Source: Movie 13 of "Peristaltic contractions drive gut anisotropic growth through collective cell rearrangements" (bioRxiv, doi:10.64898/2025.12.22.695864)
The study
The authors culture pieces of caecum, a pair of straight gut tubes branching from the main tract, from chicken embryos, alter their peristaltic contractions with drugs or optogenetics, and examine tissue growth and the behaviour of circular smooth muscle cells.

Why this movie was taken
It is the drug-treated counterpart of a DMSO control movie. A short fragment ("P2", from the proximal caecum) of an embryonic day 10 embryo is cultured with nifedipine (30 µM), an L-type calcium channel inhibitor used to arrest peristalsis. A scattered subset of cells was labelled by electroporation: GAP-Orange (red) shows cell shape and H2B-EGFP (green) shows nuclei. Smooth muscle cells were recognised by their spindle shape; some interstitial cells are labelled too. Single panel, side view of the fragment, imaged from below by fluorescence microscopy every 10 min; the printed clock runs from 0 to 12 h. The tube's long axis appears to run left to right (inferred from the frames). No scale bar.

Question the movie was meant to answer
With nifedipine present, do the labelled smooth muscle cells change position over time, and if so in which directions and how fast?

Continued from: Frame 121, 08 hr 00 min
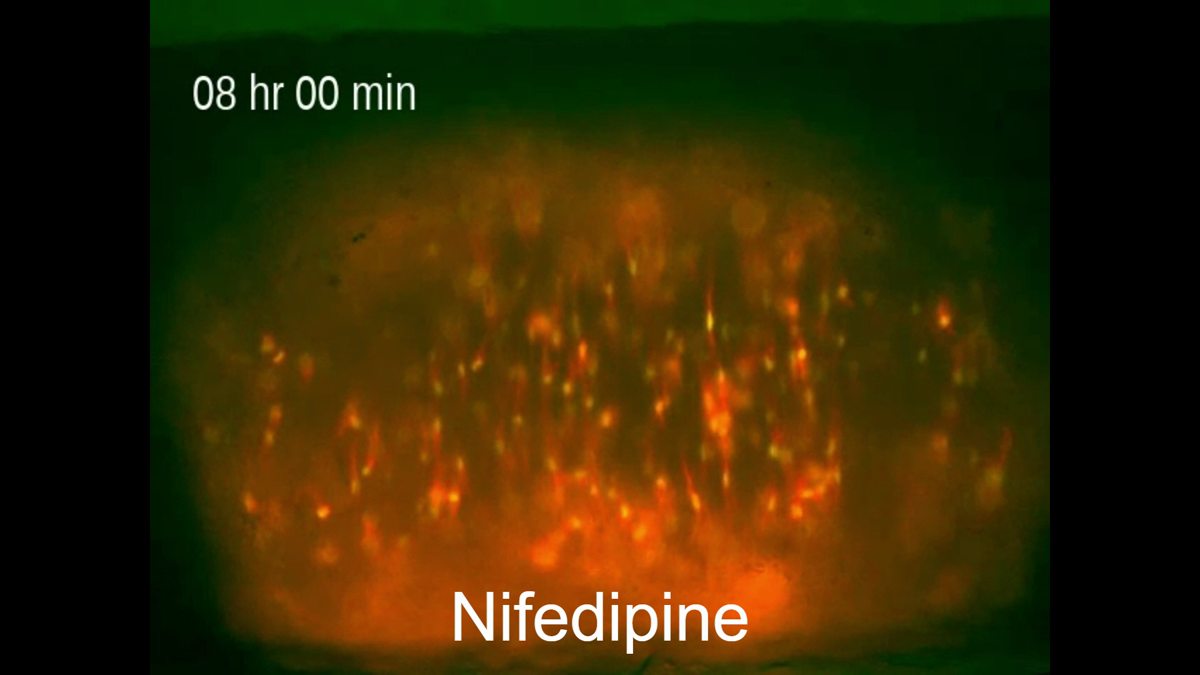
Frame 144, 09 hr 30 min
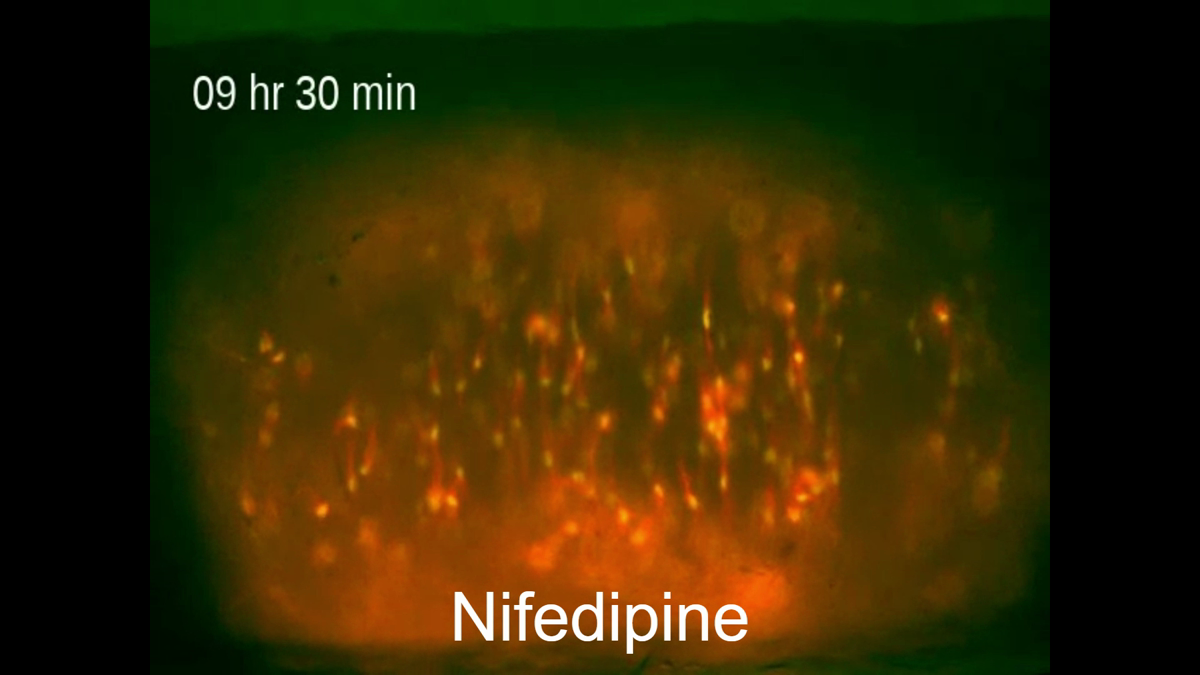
The axial shortening suggested at 8 h does not continue. Over these 90 min, nuclei at both cut ends and in mid-wall creep the same way along the tube by about a quarter of a nuclear length, which is a common drift. A small circumferential change appears instead: near-flank nuclei slip toward the near side by up to half a nuclear length, while those higher on the wall stay level or rise slightly. Slow flattening or settling of a relaxed tube could spread the cells like this. Slight widening of the wall is another possibility, but the curved surface seen from one side cannot separate them.

The near-flank nucleus that had crept toward the dense cluster now edges back away, which weakens the idea of directed sliding. Neighbours otherwise largely keep their order, GAP-Orange spindles stay circumferential, and the sampled frames show no constriction. Some end and mid-wall processes sharpen while other cells soften, probably from tilt or focus. Resting muscle still shows no sustained intercalation.

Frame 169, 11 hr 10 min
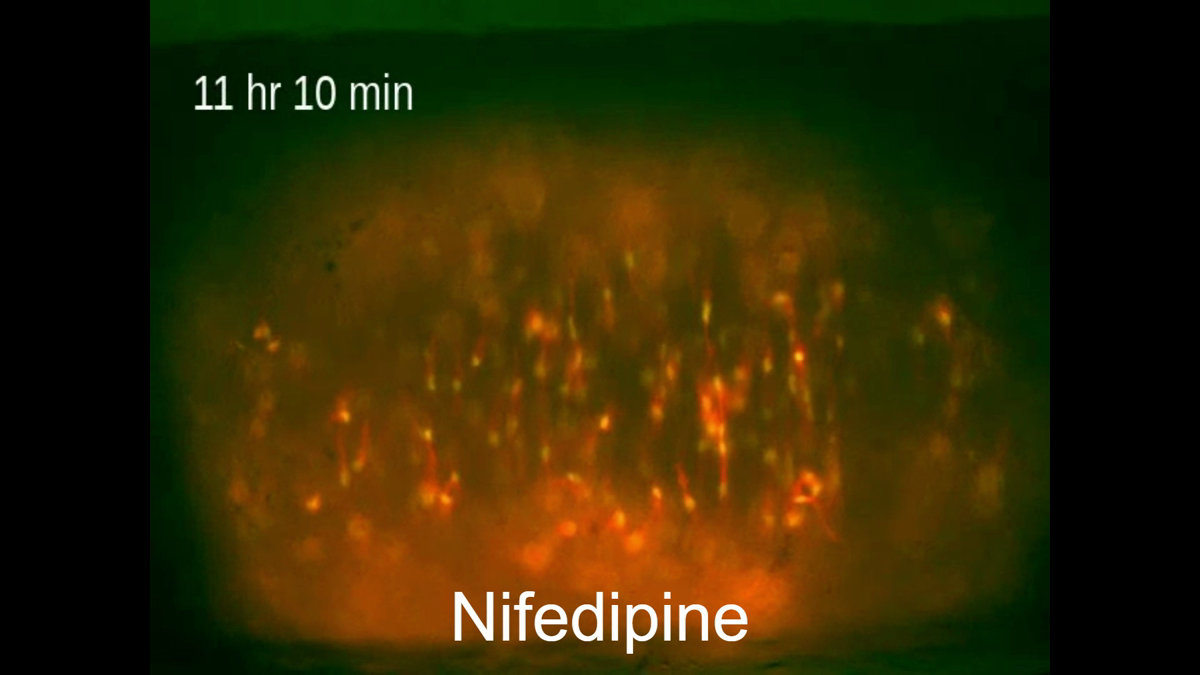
The resting muscle sheet spreads slightly, and one cell nucleus shows the clearest local displacement so far. At one cut end, nuclei slip outward by about 0.4 nuclear length and toward the far side by most of a nuclear length, while those at the opposite end barely move, giving about 1% axial lengthening that partly reverses the earlier shortening. In mid-wall, upper nuclei edge toward the far side and near-flank ones toward the near side, adding nearly 1% around the tube. Slow flattening of a relaxed tube would do both, with twist of the free end or slight tissue growth as alternatives.

On the near-flank side of the dense cluster, a nucleus slides out along a circumferential GAP-Orange process from about 9 h 40 min, by roughly one nuclear length. The nucleus beyond it moves the same way by less, so the gap between them narrows, as cell or nuclear movement within the circular muscle would produce. It keeps to the circumference and passes no neighbour sideways.

In another near-flank cluster, a thin, oblique GAP-Orange process is visible from about 10 h and persists to 11 h 10 min with varying clarity while the cluster opens into a loop. This may be protrusion by a muscle or interstitial cell, or a process tilting into focus. Elsewhere spindles stay circumferential, with no constriction.

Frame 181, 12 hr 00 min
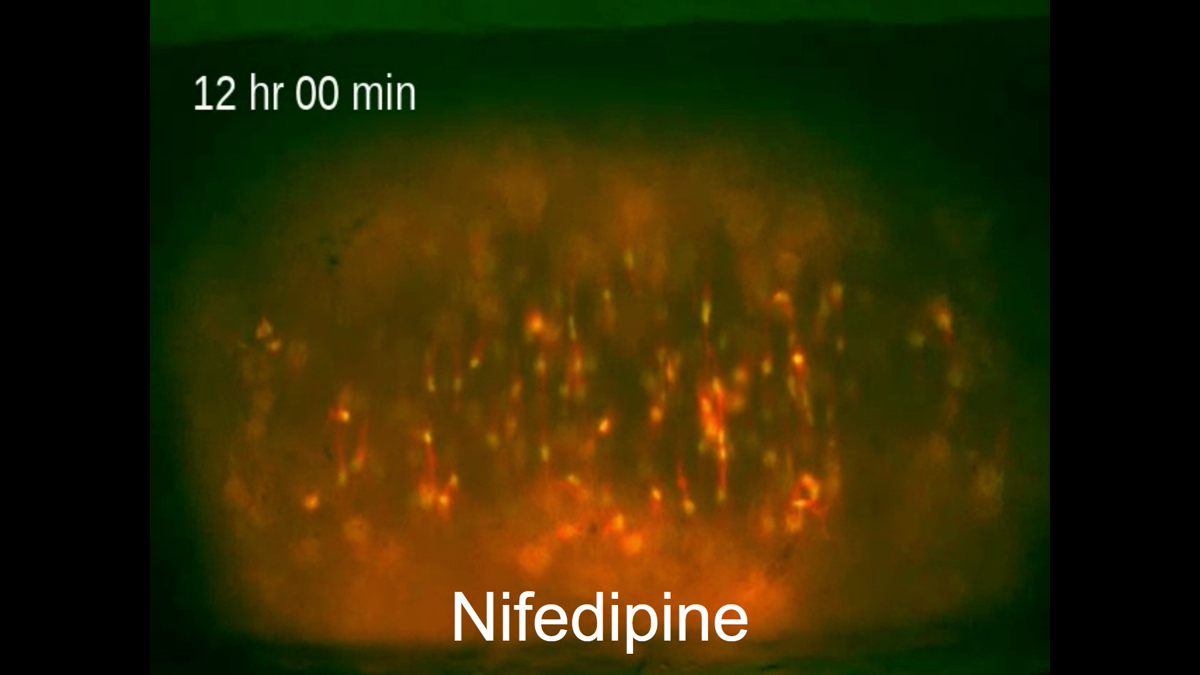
The circular muscle ends the 12 h still quiet, with most neighbours in place. Over these 50 min most labelled nuclei shift by about a quarter of a nuclear length or less. Some lower mid-wall nuclei slip slightly toward the near side while those higher up barely move, so the circumferential spreading continues weakly, and the axial lengthening suggested at 11 h 10 min does not continue. The nucleus that slid out of the dense cluster moves a little farther along its circumferential process. The spindles remain circumferential, with no constriction in the sampled frames.

The near-flank cluster still changes locally: its GAP-Orange loop sharpens along its lower edge, while the thin oblique process persists until about 11 h 50 min, then looks shorter and fainter. Protrusion and withdrawal by a living cell would fit, but so would tilt, since nearby bodies also blur.

Across the movie, the labelled layer became about 2% shorter along the tube and about 5% more spread around it, mostly between 1 h 10 and 4 h 50 min, and several cells divided circumferentially. Most displacement was slow and shared, with no cell seen passing its neighbours along the tube. This fits a need for contraction to move cells lengthwise, but only the DMSO control can test that, and nifedipine's other calcium-dependent effects remain possible.

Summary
In the caecal wall, circular muscle cells encircle the tube, and calcium entry through L-type channels drives their myosin to produce peristalsis. Nifedipine blocks this entry, and the sampled frames show no constriction, although 10-min sampling could miss brief ones. The GAP-Orange spindles are circumferential at 0 h and remain so at 12 h. After settling in the first 10 min, the wall moves as a connected, slowly deforming sheet. From about 1 h 10 to 4 h 50 min its cells spread around the tube by about 4% and the fragment's outline widens by roughly 5%; a weaker spread follows after 8 h. From about 2 h 10 min the layer shortens along its axis, first from one cut end and then from the other, by 3-4% by 8 h, and recovers about 1% near 11 h. At least seven cells divide between 2 h 10 and 4 h, their daughters separating mainly circumferentially. Loss of muscle tone, passive relaxation, fragment tilt and these divisions could together explain the change. Neighbours largely keep their order.

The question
The labelled cells do change position, but slowly and mostly together. The larger movement is circumferential: upper-wall cells end nearer the far side by almost two nuclear lengths. Mid-wall cells drift about one nuclear length along the tube until 3 h 20 min, then return by roughly two-thirds of that. Shared speed peaks at about one nuclear length per hour around 3 h, after the initial settling, and is mostly about 0.1-0.2 later; without a scale bar I cannot give micrometres. Separating daughters and one nucleus leaving a dense cluster after 9 h 40 min move relative to their neighbours, along the circumference. No cell convincingly passes its neighbours along the tube. The movie answers partly, since tilt and focus loss limit tracking. In the DMSO counterpart, followed in the same way, the layer also spreads around the tube, by 3-4%, but ends about 1% longer rather than 2% shorter, and its outline narrows. One fragment per condition cannot establish that lost contraction causes the difference.

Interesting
Divisions continue under nifedipine and point around the tube. Confidence is high for the clearest ones, which show a metaphase bar or rounding followed by persistent paired nuclei, and lower for whether every cell is muscle. Without contraction to redistribute them, such daughters could widen the tube rather than lengthen it. Long-term clone tracking with smooth muscle actin staining, with and without contraction, would test this.

Muscle alignment survives 12 h of apparent rest, so maintaining it may not need ongoing contraction; matrix or cell junctions could suffice. I am fairly confident about the alignment, less about its cause. Disrupting integrins, cadherins or collagen under nifedipine would test it. A near-flank cell with an oblique process, at about 10 h-11 h 50 min, is a possible local exception.

The wall widens and shortens mainly in the first hours. Lost tone is a likely early cause, with growth adding more slowly. Confidence is moderate, because one side view cannot fully separate widening from rolling. Optical sectioning of the diameter, with drug washout and a myosin inhibitor, would help.

